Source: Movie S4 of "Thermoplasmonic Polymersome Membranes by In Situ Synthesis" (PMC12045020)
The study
The authors grow roughly 2 nm gold nanoparticles inside the membranes of PMPC-PDPA polymer vesicles (polymersomes), measure how they respond to laser light, and test them in cultured T98G human glioblastoma cells under a scanning laser.

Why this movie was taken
It is a control. T98G cells were given pristine polymersomes, which contain no gold, at a dose equivalent to that of the gold-loaded ones. A 514 nm confocal laser was raster-scanned over the field in cycles alternating with low-power imaging. Green is the calcein-based "live" label; magenta is BOBO-3 iodide, the "dead" label; bright-field images were also collected. It is a single panel. The treatment lasted 90 min in total, with about 3 min of cumulative 514 nm exposure; the printed clock runs from 0.0 to 179.3 s and so probably counts cumulative exposure, not elapsed time. Which of the laser intensities was used is not stated. Scale bar 100 µm.

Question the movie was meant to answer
What happens to the live and dead labels, and to the shape of the cells, during laser scanning when the polymersomes carry no gold?

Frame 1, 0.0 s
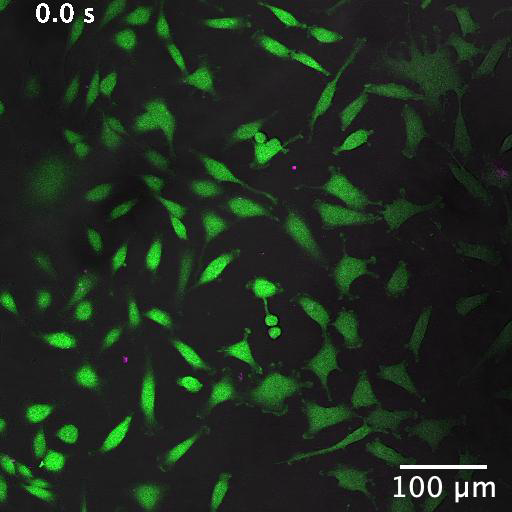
These are T98G glioblastoma cells growing attached to the dish, and nearly all have intact membranes before scanning begins. Live cells' esterases turn the calcein label into a charged dye that an intact plasma membrane retains; here it fills spindle-shaped and polygonal bodies out into their tapering processes. BOBO-3 is normally kept out by that membrane and brightens on binding nucleic acids. It marks only a few specks, most far smaller than a nucleus and probably debris, plus a faint patch at the edge of the field that could be a damaged cell.

In other work, cells take up PMPC-PDPA vesicles by endocytosis, and acidifying endosomes protonate PDPA and disassemble them. Uptake cannot be seen here. Without gold to absorb 514 nm light, the experiment tests whether scanning, polymer and dyes alone harm the cells.

Adhesion looks sound: most cells are spread or elongated, with small lobes and ruffles along some margins. A few are compact, and one extends a thin strand toward two calcein-retaining round bodies, perhaps rounded cells or large blebs, so some irregular shapes predate the exposure. Calcein is weaker in the flatter cells toward one side, which may reflect thickness, focus or uneven illumination, so each cell is best compared with itself.

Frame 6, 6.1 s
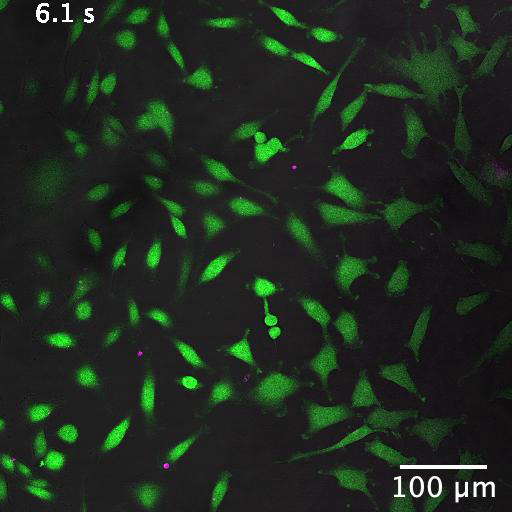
The T98G cells keep their membranes closed through the first cycles: calcein stays inside their bodies, and no intact cell gains a BOBO-3-stained nucleus. Polymer without gold, dyes and scanning so far cause no visible acute permeabilisation, though the exposure is still short.

The BOBO-3 changes come from moving particles. One speck travels roughly 18 µm past stationary cells, while a second appears beside the end of a spindle-shaped cell and then shifts in a similar direction. That cell still holds its calcein, so the second speck is probably passing debris carried by slow medium flow, not its own nucleus. A third speck stays put, presumably stuck to the dish.

Adhesion holds, as almost every cell keeps its place and outline. Tapering processes fade on one side while the flat cells opposite brighten and show sharper fingers, which fits a small focus change better than retraction or new dye uptake. One small, compact cell looks rounder, but its outline fluctuates too much to call this rounding.

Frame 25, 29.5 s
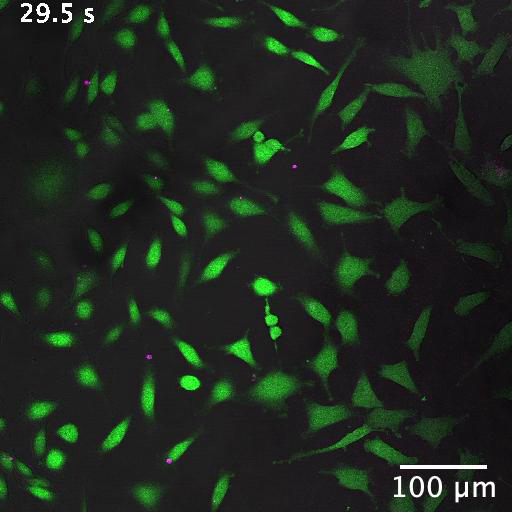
The T98G cells keep their membranes closed and remodel their shapes: calcein stays inside, no nucleus takes up BOBO-3, and adhesion persists across the field.

The small compact cell does round up. Between about 12 and 17 s on the clock it loses its pointed ends, its length-to-width ratio falling from about 1.5 to 1.35, and it goes on as a smooth, bright, larger-looking oval. Its membrane evidently still holds, and this could be mitotic rounding or local stress; without a chromosome label I cannot choose. Elsewhere, the long spindle low in the field advances its thin process only about 4 µm and then holds it there as it turns beaded, while other cells lose short spikes or tips, probably ordinary actin-driven protrusion and retraction. The strand to the two round bodies turns beaded too, and a fine process now extends beyond the lower one.

The BOBO-3 speck I called passing debris has stayed against its cell's end, so it is probably stuck there. The other drifts, turns and stops near another spindle's tip, perhaps caught on a fine process.

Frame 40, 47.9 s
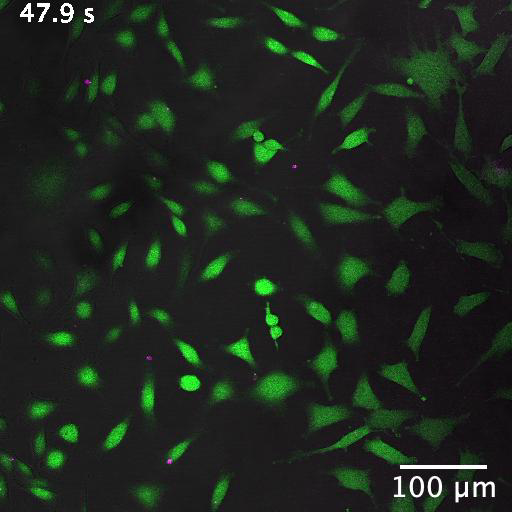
The T98G cells still hold calcein and keep BOBO-3 out of their nuclei, so polymer, dyes and scanning cause no visible permeabilisation yet. The BOBO-3-stained specks by the two spindle tips barely move, which supports their being stuck debris.

The large spread cell with spiky margins receives a visitor rather than making a bleb. A round calcein-filled body, about 7 µm wide, appears at about 34 s over the elongated cell next to it, crosses some 11 µm in roughly 7 s on the clock and comes to rest at the spread cell's margin. A body that arrives from elsewhere is probably a cell fragment or large vesicle settling from the medium. Its calcein shows a sealed membrane of its own, as in other work where intact cell-derived vesicles hold the dye and lysed ones do not [PMC4589801]. In the lobed cluster one lobe becomes smoother and more distinct. The strand leading to the two round bodies shortens and thickens, and the process beyond them draws back, suggesting retraction. Several cells lose fine spikes, but fading across neighbouring cells means focus may contribute.

The rounded cell stays smooth and bright. If exposure was spread evenly over the 90 min, this interval spans roughly nine minutes, so a lasting mitotic round-up remains plausible, as does stress.

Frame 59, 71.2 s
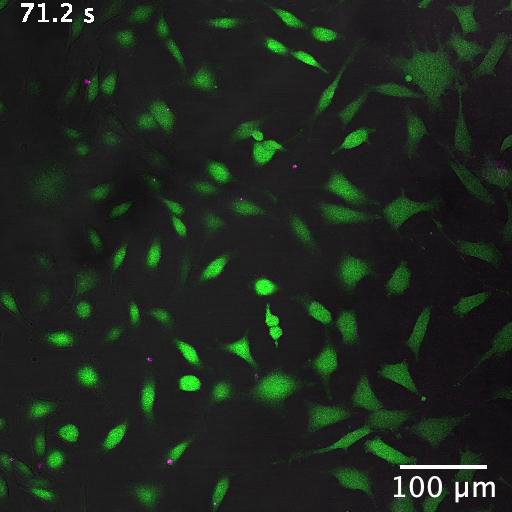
The T98G cells still hold calcein, and no nucleus newly fills with BOBO-3, so membrane integrity survives about 40% of the exposure without gold. One new BOBO-3 speck appears between cells in the crowded corner, but it is far smaller than a nucleus and its neighbours keep their calcein, so it is probably drifting debris.

Shape change stays local. In the lobed cluster, the lobe that had become distinct merges back into the main body, leaving a smoother cell with one pointed end. This reversal fits a lobe being drawn in by the actin cortex, though overlapping cells could look similar. The two round bodies become more irregular and press closer together as the upper strand broadens into its body, again without visible calcein loss. The calcein-filled body that settled at the large spread cell's margin stays there and keeps its dye, creeping only about 3 µm along it, so it has probably stuck to the cell surface.

The rounded cell neither divides nor respreads. With even spacing it has been round for roughly 27 minutes, still compatible with mitosis or stress.

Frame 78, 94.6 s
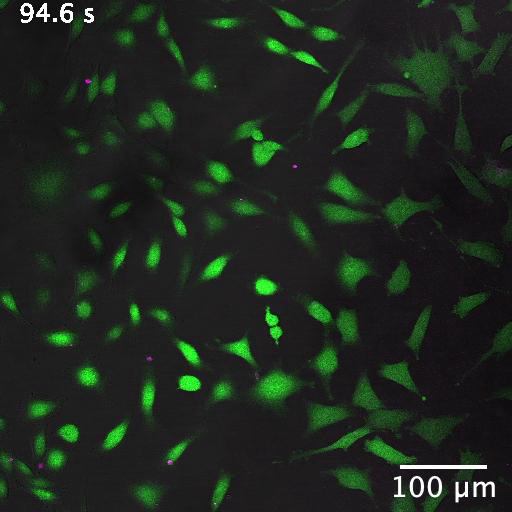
The T98G cells are in a quiet stretch: past the halfway point of the exposure, their membranes still retain calcein, no nucleus fills with BOBO-3, and nearly every cell keeps its place and spread shape. Calcein can be excited at 514 nm, so the lack of obvious dimming argues against both leakage and heavy bleaching, unless the display was rescaled. The BOBO-3 specks hold their positions, including the recent arrival in the crowded corner, so it too has probably stuck.

The small shape changes are slight. The upper of the two round bodies draws its strand in a little further, and both keep their calcein. The settled body at the large spread cell's margin keeps its calcein and creeps a few micrometres over it, so its membrane too survives this stretch; the cell itself makes no blebs around it.

The rounded cell still neither cleaves nor flattens. With even spacing it has been round for nearly 40 minutes. Untreated U251 cells, another glioblastoma line, took about 50 minutes from rounding to chromosome segregation [PMC8306299], so this is still within an ordinary mitosis; stress remains possible.

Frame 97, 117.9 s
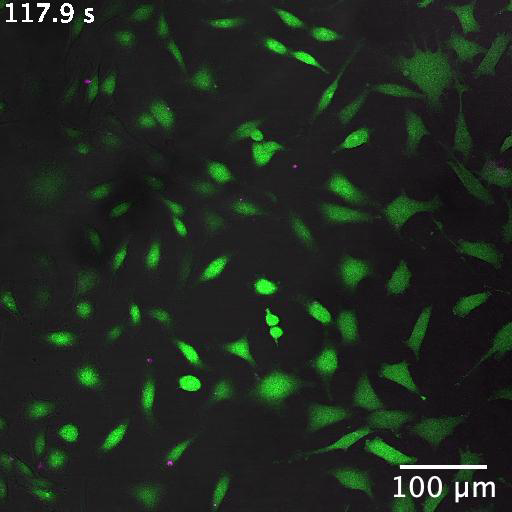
The settled body at the margin of the large spread cell loses its calcein, the first membrane failure in this movie, although it is a fragment and not a cell. It stays bright until about 115 s on the clock and within two or three seconds falls to the level of the cell behind it, leaving a faint ghost in the same place. The spread cell's own calcein and marginal spikes remain, so a focus shift cannot explain it; the fragment's membrane has probably broken open.

The T98G cells themselves remain intact about two thirds of the way through the exposure: their bodies hold calcein, no nucleus newly fills with BOBO-3, and none detaches. Without gold, the combined burden of light, dyes and polymer still causes no visible failure in a whole cell.

The two round bodies lose their small irregular projections and become smoother. The upper one is now teardrop-shaped, and the lower is nearly round with a short tail. Cortical tension drawing in surface protrusions could explain this.

The rounded cell still neither divides nor respreads. With even spacing it has been round for about 50 minutes, about the average from rounding to chromosome segregation in untreated U251 glioblastoma cells [PMC8306299], so a normal mitosis should soon show cleavage; slow mitosis or stress would not.

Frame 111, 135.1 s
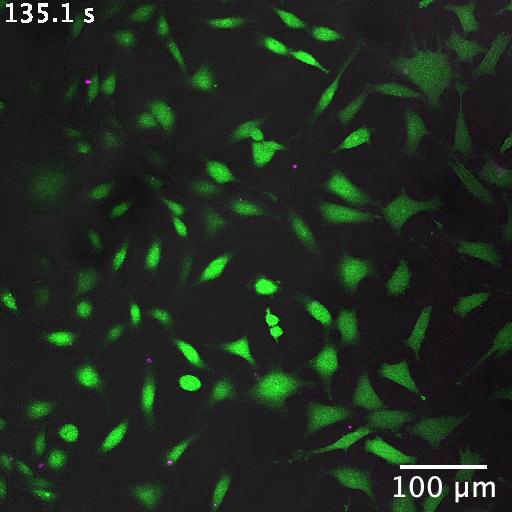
The T98G cells still keep their membranes closed three quarters of the way through the exposure: calcein stays in their bodies and no nucleus newly fills with BOBO-3. One new BOBO-3 speck appears late in the interval between the long spindle and its flat neighbours. It is much smaller than a nucleus and those cells keep their calcein, so it is probably debris that drifted in.

The fragment at the large spread cell's margin does not regain its calcein; only a pale ghost marks it while the cell beneath stays filled, as expected if its membrane broke open. In the lobed cluster, the small round body wedged between the two larger cells loses its round outline and blends with its paler neighbour. A lobe being drawn back by the cortex, or cells sliding over one another, could explain this. One cell at the edge of the field grows brighter and lumpier, perhaps drawing itself in, though focus flickers there. The lower of the two round bodies becomes slightly angular again, so their smoothing was not a steady progression.

The rounded cell stays undivided and calcein-filled after roughly an hour, assuming even spacing, still compatible with slow mitosis or stress.

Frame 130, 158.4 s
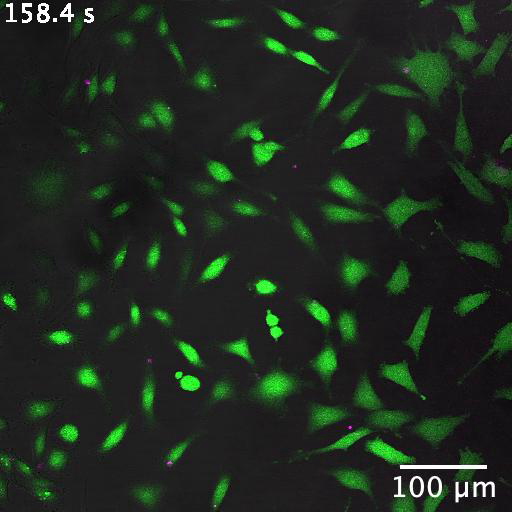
The rounded T98G cell finally changes: at about 145 s on the clock it gains a small calcein-filled body at its margin, which grows to roughly 8 µm by the end. This is far too unequal for ordinary division. It is probably blebbing, with pressure pushing cytoplasm out where membrane has lifted off the actin cortex. In other cultured cells, blebs form at late mitosis as well as in early apoptosis, so after over an hour rounded (assuming even spacing) I cannot choose. No BOBO-3 enters, so its membrane still holds.

BOBO-3 gathers from about 140 s in the fragment that settled on the large spread cell with spiky margins, on the same spot where the fragment lost its calcein. The stain trails the calcein loss by more than 20 s on the clock, roughly ten minutes with even spacing. The fragment therefore probably carries nucleic acid, and either its leak admits BOBO-3 slowly or stain takes time to build up. The spread cell keeps its calcein, so the stain is not its own nucleus. Calcein turns grainier in the crowded corner, from focus, compartmentalised dye or small surface blebs. The wedged body in the lobed cluster is distinct again, so it had not been permanently drawn in. Elsewhere, cells stay attached and intact.

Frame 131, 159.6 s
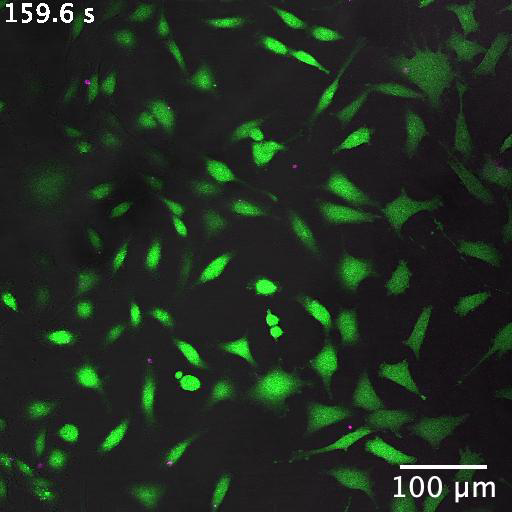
The T98G cells barely change in this short step, about half a minute of real time if exposure was evenly spaced. The rounded cell keeps its small calcein-filled body at the same size and place, and BOBO-3 still stays out of both. In other cells a bleb is pulled back by myosin-driven contraction of its new cortex within a minute or two [PMC4632591], so this one, present for several minutes, may be stabilised or pinched off.

Thin processes sharpen on many cells at once, including a long tail whose tip alone was clear before. This is most likely refocusing, because sharpness alternates from one frame to the next at this stage and so many cells would not extend together. The BOBO-3-stained fragment on the spiky spread cell keeps its place, while that cell's calcein remains, so the stain stays confined to the fragment. Without gold, membrane integrity and adhesion of the cells hold.

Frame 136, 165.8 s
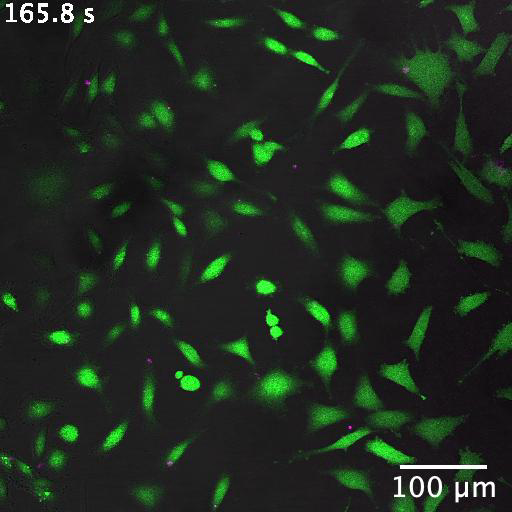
One spindle-shaped T98G cell just above the rounded cell begins to lose its calcein, probably an early membrane leak. From about 163 s on the clock it dims, and by the end of this step it has lost nearly a fifth of its signal relative to cells nearby, more than its earlier fluctuations. It keeps its outline and place, and BOBO-3 stays out of it. The other cells retain calcein, remain attached and gain no BOBO-3-filled nucleus more than 90% of the way through the exposure.

The rounded cell still carries its small calcein-filled body, with little change in size or position. With even spacing that body is now about ten minutes old, far longer than the minute or two a typical bleb lasts in other cells. This favours a stabilised bleb or a pinched-off fragment, and its calcein shows that its own membrane is sealed. The cell neither sheds more pieces nor divides, so slow mitosis and stress both remain possible.

The fragment on the spiky spread cell holds more BOBO-3 than before. That cell's retained calcein remains the better evidence against failure of its own membrane.

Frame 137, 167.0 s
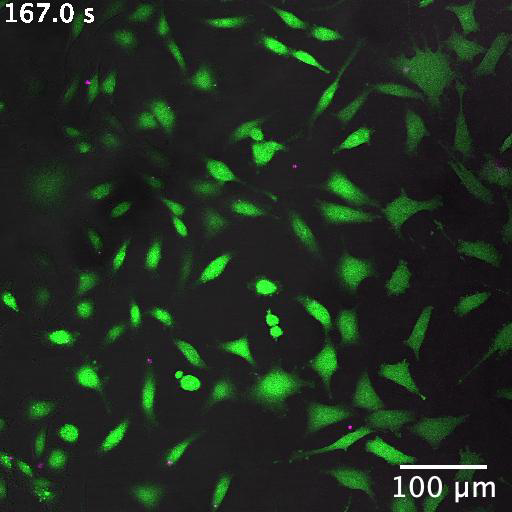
The spindle-shaped T98G cell above the rounded cell continues to lose calcein: over this single step, about half a minute if exposure was evenly spaced, it drops to about three quarters of its former signal relative to nearby cells, and its remaining dye begins to look mottled. Cells around it hold theirs even though the field comes into sharper focus, so this is a leak in one cell rather than bleaching or defocus. BOBO-3 does not fill its nucleus.

Nothing else clearly changes. The other cells stay attached and filled with calcein. The rounded cell and its small calcein-filled body keep their sizes and spacing, so the body is neither being drawn back nor drifting away, as expected of a stabilised bleb or an attached fragment.

Fine processes and marginal spikes reappear on many cells together, including the long tail that again joins its tip to its cell body. Such simultaneous recovery fits refocusing better than new protrusion. The BOBO-3 spot on the spiky spread cell looks weaker, but its strength flickers with focus, so I would not read this as dye leaving.

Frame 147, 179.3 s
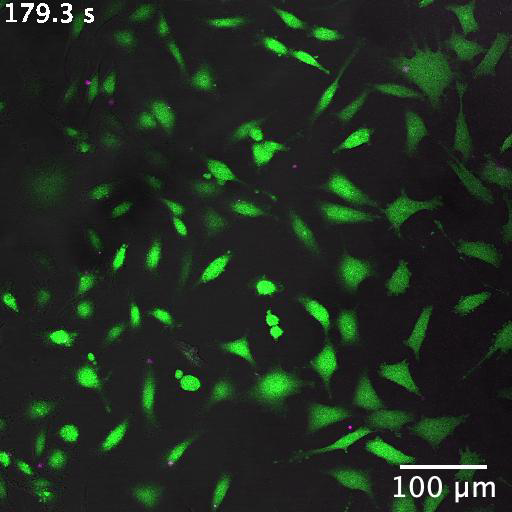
The spindle-shaped T98G cell just above the rounded cell loses most of its remaining calcein. It passes half its former signal at about 172 s on the clock and ends near 30% as a faint, grainy remnant in its original place, about eight minutes after the dimming began if exposure was evenly spaced. Its neighbours stay bright, so bleaching or refocusing cannot explain this. Its nucleus has not filled with BOBO-3. The leak may pass calcein more readily than the bulkier BOBO-3, or staining may lag: in the study's movie of gold-loaded, laser-scanned cells, BOBO-3 typically follows calcein loss by about three minutes and sometimes nine, so this movie may simply end too soon. Death is probable but not confirmed.

A small calcein-filled body at the tip of a flat triangular cell also loses its dye by about 176 s while the cell itself stays filled, much as the fragment on the spread cell did.

The cell with the long thin tail gains small calcein-filled bodies beside its margin, the largest growing to about 8 µm, and similar ones appear beside a spindle below the lobed cluster. These are probably blebs, from stress or ordinary cortical instability. The rounded cell keeps its body and never divides.

Without gold, nearly all cells finish attached and calcein-filled. Without an unscanned comparison in this field, the cause of the one loss remains open.

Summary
T98G cells keep calcein, the charged dye made by their esterases, behind an intact plasma membrane, while BOBO-3 enters and stains nuclei only when that membrane fails. From 0 to about 163 s, nearly all cells stayed attached and calcein-filled, and no intact cell gained a BOBO-3-filled nucleus. Most BOBO-3 specks that arrived or drifted were far smaller than nuclei, so they were probably debris.

Shape change was local. One compact cell rounded up between about 12 and 17 s and neither divided nor respread. It gained a small calcein-filled body at about 145 s, which persisted to the end. A calcein-filled fragment about 7 µm wide drifted in at about 34 s, settled on the large spiky spread cell, abruptly lost its calcein at 115–118 s and took up BOBO-3 from about 140 s, while the cell beneath stayed filled. The two round bodies lost their connecting strand. Many fine processes faded and reappeared together, mostly a focus effect. From about 163 s one spindle cell lost its calcein where it lay, ending near 30% of its former signal, while small bodies, probably blebs, appeared beside a few others.

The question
Partly answered. Without gold, scanning left the live label in nearly every cell, produced no new nuclear BOBO-3 staining, and caused no widespread rounding or detachment; the frames at 0.0, 47.9, 117.9 and 159.6 s show this. Shape changes were confined to individual cells, including the rounded cell with its small body (159.6 s). The exception is the spindle cell that lost calcein between about 163 and 179.3 s, without nuclear BOBO-3. The study's laser-scanned gold movie looks very different, with most cells losing calcein and taking up BOBO-3 by its end. Its unscanned gold control also loses a few cells late, so one loss here need not be due to light. The movie therefore argues against widespread acute damage, but cannot exclude slow or late harm. It shows no polymersome uptake and has no unscanned, gold-free comparison, and the laser intensity is unstated.

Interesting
First, calcein loss and BOBO-3 staining are separate steps. The settled fragment lost calcein more than 20 s on the clock before it stained, roughly ten minutes with even spacing, and the spindle cell lost calcein too late in the movie for its lack of BOBO-3 to mean much. I am confident of both calcein losses, less so of the cell's death. Longer imaging with annexin V and dead-cell dyes of different sizes would test whether the leak is size-selective or the stain merely slow.

Second, one cell stayed round for most of the movie, over an hour if exposure was evenly spaced, then gained a lasting calcein-filled body. Untreated U251 glioblastoma cells take about 50 minutes from rounding to chromosome segregation [PMC8306299], so this is long. Mitotic arrest, stress or early apoptosis could explain it. The rounding is clear; its cause is not. A histone reporter with a caspase sensor would distinguish them.

Third, bleb-like bodies and the cell's calcein loss cluster near the end. This might reflect cumulative light, dye or polymer stress, or simply time in the chamber, which the late losses in the unscanned gold control make plausible. My confidence is low because few cells are involved. Bleb counts in unscanned, polymer-free and dye-free controls, with an actin reporter, would test it.

